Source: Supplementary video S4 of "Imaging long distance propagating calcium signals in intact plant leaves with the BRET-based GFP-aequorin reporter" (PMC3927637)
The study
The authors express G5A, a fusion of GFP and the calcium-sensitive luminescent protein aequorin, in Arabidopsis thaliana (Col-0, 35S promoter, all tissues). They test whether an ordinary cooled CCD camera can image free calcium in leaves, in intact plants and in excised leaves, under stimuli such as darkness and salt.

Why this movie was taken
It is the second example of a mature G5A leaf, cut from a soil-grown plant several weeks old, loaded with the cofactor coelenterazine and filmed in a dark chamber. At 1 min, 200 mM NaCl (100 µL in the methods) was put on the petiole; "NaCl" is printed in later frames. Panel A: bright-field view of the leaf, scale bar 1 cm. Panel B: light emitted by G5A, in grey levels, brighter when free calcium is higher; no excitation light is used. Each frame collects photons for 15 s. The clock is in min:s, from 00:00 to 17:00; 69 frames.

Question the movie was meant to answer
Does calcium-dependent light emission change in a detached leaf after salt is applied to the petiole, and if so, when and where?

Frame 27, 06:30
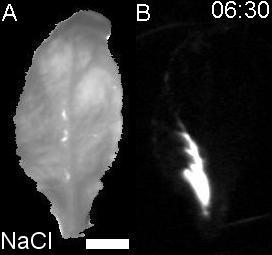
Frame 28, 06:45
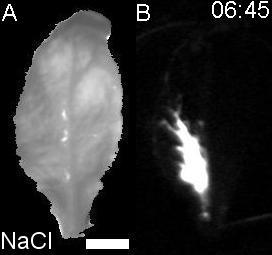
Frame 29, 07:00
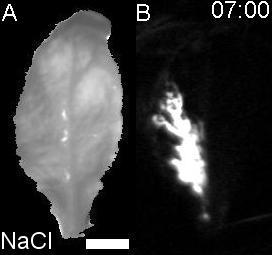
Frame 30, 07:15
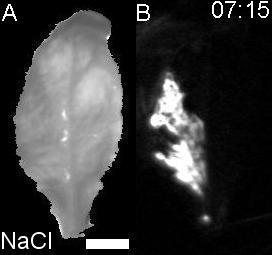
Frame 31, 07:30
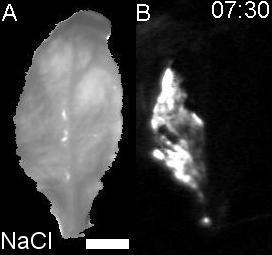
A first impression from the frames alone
Waves 2 and 3 tile the blade: the third stops along the border where the second stopped about six minutes earlier. Seen: by 07:45-08:15 the second wave's tipward, midrib-facing edge is an oblique line running from near the midrib toward the margin, and its marginal thread ends at one point on the rim. At 13:30-14:30 the third wave enters the same half from the distal midrib. Its basal edge follows nearly the same oblique line, and its marginal strand ends within about 1 mm of that rim point. There is little overlap. Inference: the two fronts come from opposite sides and respect one boundary. This could be a hydraulic watershed between vein sectors, refractory or aequorin-depleted tissue left by wave 2, or a salt-filled domain that cannot respond again. The notes say the territories differ largely, but not that the borders coincide.

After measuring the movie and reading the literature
Two calcium waves split one salted leaf
In one cut leaf given salt at its stalk, a third calcium wave filled tissue the second had left dark and stopped within 1-2 mm of where the second had stopped about six minutes before; why is untested, but each wave entering by its own vein strand is the likeliest reason.

The cause cannot be tested in these films: there is no venation map, dye, repeat wave through one strand or final reporter discharge. What can be tested is the pattern. It holds in the one leaf able to show it.

Salt on the petiole set off three calcium waves. The third filled what the second had left and stopped within 1-2 mm of the same oblique line. Along about 10 mm the mean gap is 0 mm at a low threshold, 1.4 mm at a higher one and 3 mm at a high one, and the two edges follow each other row by row. Optical spread is 1.4-1.9 mm. Mirroring wave 3 about the midrib raises the overlap from 19% to 39-58%. In the contested half, 89% of pixels differ at least threefold between the waves. One control is less kind: 43 of 89 shifted copies of wave 3 overlap wave 2 no more than the real one, so low overlap alone proves little. The evidence is that the edges abut and match.

Why? Seen: the waves run in the petiole on three tracks, 1-3 mm apart, each leading to the matching part of the leaf. Seen: wave 2 came first and stopped although the tissue beyond was fresh and later fired. Seen: wave 2 ended there as abruptly as wave 3 did from the other side (1.40 and 1.16 mm), though both are near the blur limit. Inferred, about 50%: each strand supplies a catchment and is loaded at its own time. Published work favours vascular carriage with spread from veins.

Refractory or salt-filled tissue remains possible for the stop of wave 3, about 30%. Strongly lit wave-2 tissue stayed nearly dark in wave 3 (median 17 against 153). I had counted a sharper wave-3 edge in its favour; an unbiased mask largely removed that. Depleted aequorin, about 15%, is weakened by unchanged interior glow but helped by a fall at the margin.

The second detached leaf also shows two episodes in separate tissue, so exclusion holds in 2 of 2. There, however, a dark gap parts them, and the later wave shows no petiole track; neither the shared border nor the strand entry repeats. The paper describes those two domains but not their exclusion, nor this leaf's border. New is the abutting border in one leaf; it should be claimed no wider.

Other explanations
1. REFRACTORY OR SALT-FILLED TISSUE (wave 2 stops by decay; wave 3 is blocked by tissue that fired 6 min before), about 30%. For: pixels above 220 in wave 2 reach a median of only 17 in wave 3, against 153 where wave 2 was below 30; refractory calcium responses are known in elicited plant cells (PMC13164986). Against: cannot explain the stop of wave 2. The sharper wave-3 edge I first measured came partly from choosing wave-2 pixels by brightness; with purely geometric regions the left and right fall-offs are alike (80, 48, 29 vs 83, 56, 34), so it no longer counts in favour, though the row-wise fall is still shorter on the wave-2 side (1.16 vs 1.86 mm). Margin pixels with two transients (row 53, x38: 100 then 255; row 59, x36: 192 then 103) speak against an absolute block but lie within one blur width.

2. REPORTER USED UP, about 15%. For: aequorin is consumed (established); no discharge test; margin glow fell from 12.1 to 5.6 after wave 2, then 8.4. Against: interior glow of wave-2 tissue was 5.2 before, 5.9 after, 5.0 at the end. Glow also depends on calcium and scatter, so this is suggestive only.

3. CHANCE OR DISPLAY ARTEFACT, about 5%. For: one leaf, clipping, blur, and the shift test (43 of 89). Against: mirrored control and edge correlation.

4. Uneven coelenterazine loading may explain never-lit patches, but both sides of the border emit strongly.

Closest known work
NEAREST for the phenomenon: PMC3927637 (source, opened). Same stimulus and two separate domains in S3. New here: in the second leaf the territories of two large waves abut along one border.
NEAREST for the mechanism: PMC9586480 (passages opened). Wounding, glutamate and salt give vascular then slower waves out of veins, attributed to bulk flow and diffusion; salt waves start at varying places along veins. No successive complementary territories in the passages read.
PMC12411437 (passages opened): one wound wave leaves the veins and crosses the tissue between them; reduced in cngc2 and cngc4.
PMC4399992 (passages opened): vascular connection predicts induction between leaves; not within a leaf and not calcium.
PMC10828190 (passages opened): 200 mM NaCl fed into leaf vasculature depolarises via chloride and GLR3.3; electrical only.
PMC13164986 (passages opened): review of refractory calcium responses to repeated elicitor.
PMC12054841 (abstract only): pressure-driven mass flow.

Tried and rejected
Sharper wave-3 edge as evidence for refractoriness: withdrawn after a geometric mask and a test of the wave-2 edge. Low total overlap as proof of tiling: insufficient, 43 of 89 shifts do as well. Waves 1 and 3 sharing petiole pixels as proof of double firing: tracks 3-4 px apart, blur 6-8 px. Margin pixels with two transients: within blur. Resting glow as a reporter assay: suggestive only. Wave-3 integral of 9 in wave-2-only tissue: dropped, the mask selects for it. Bright-field vein gap: unresolved. Overlap-class glow in a check: contaminated by printed labels. A separate petiole track in S3: looked for, not seen for episode 2. Literature searches gave no direct match; openly licensed titles and abstracts only.

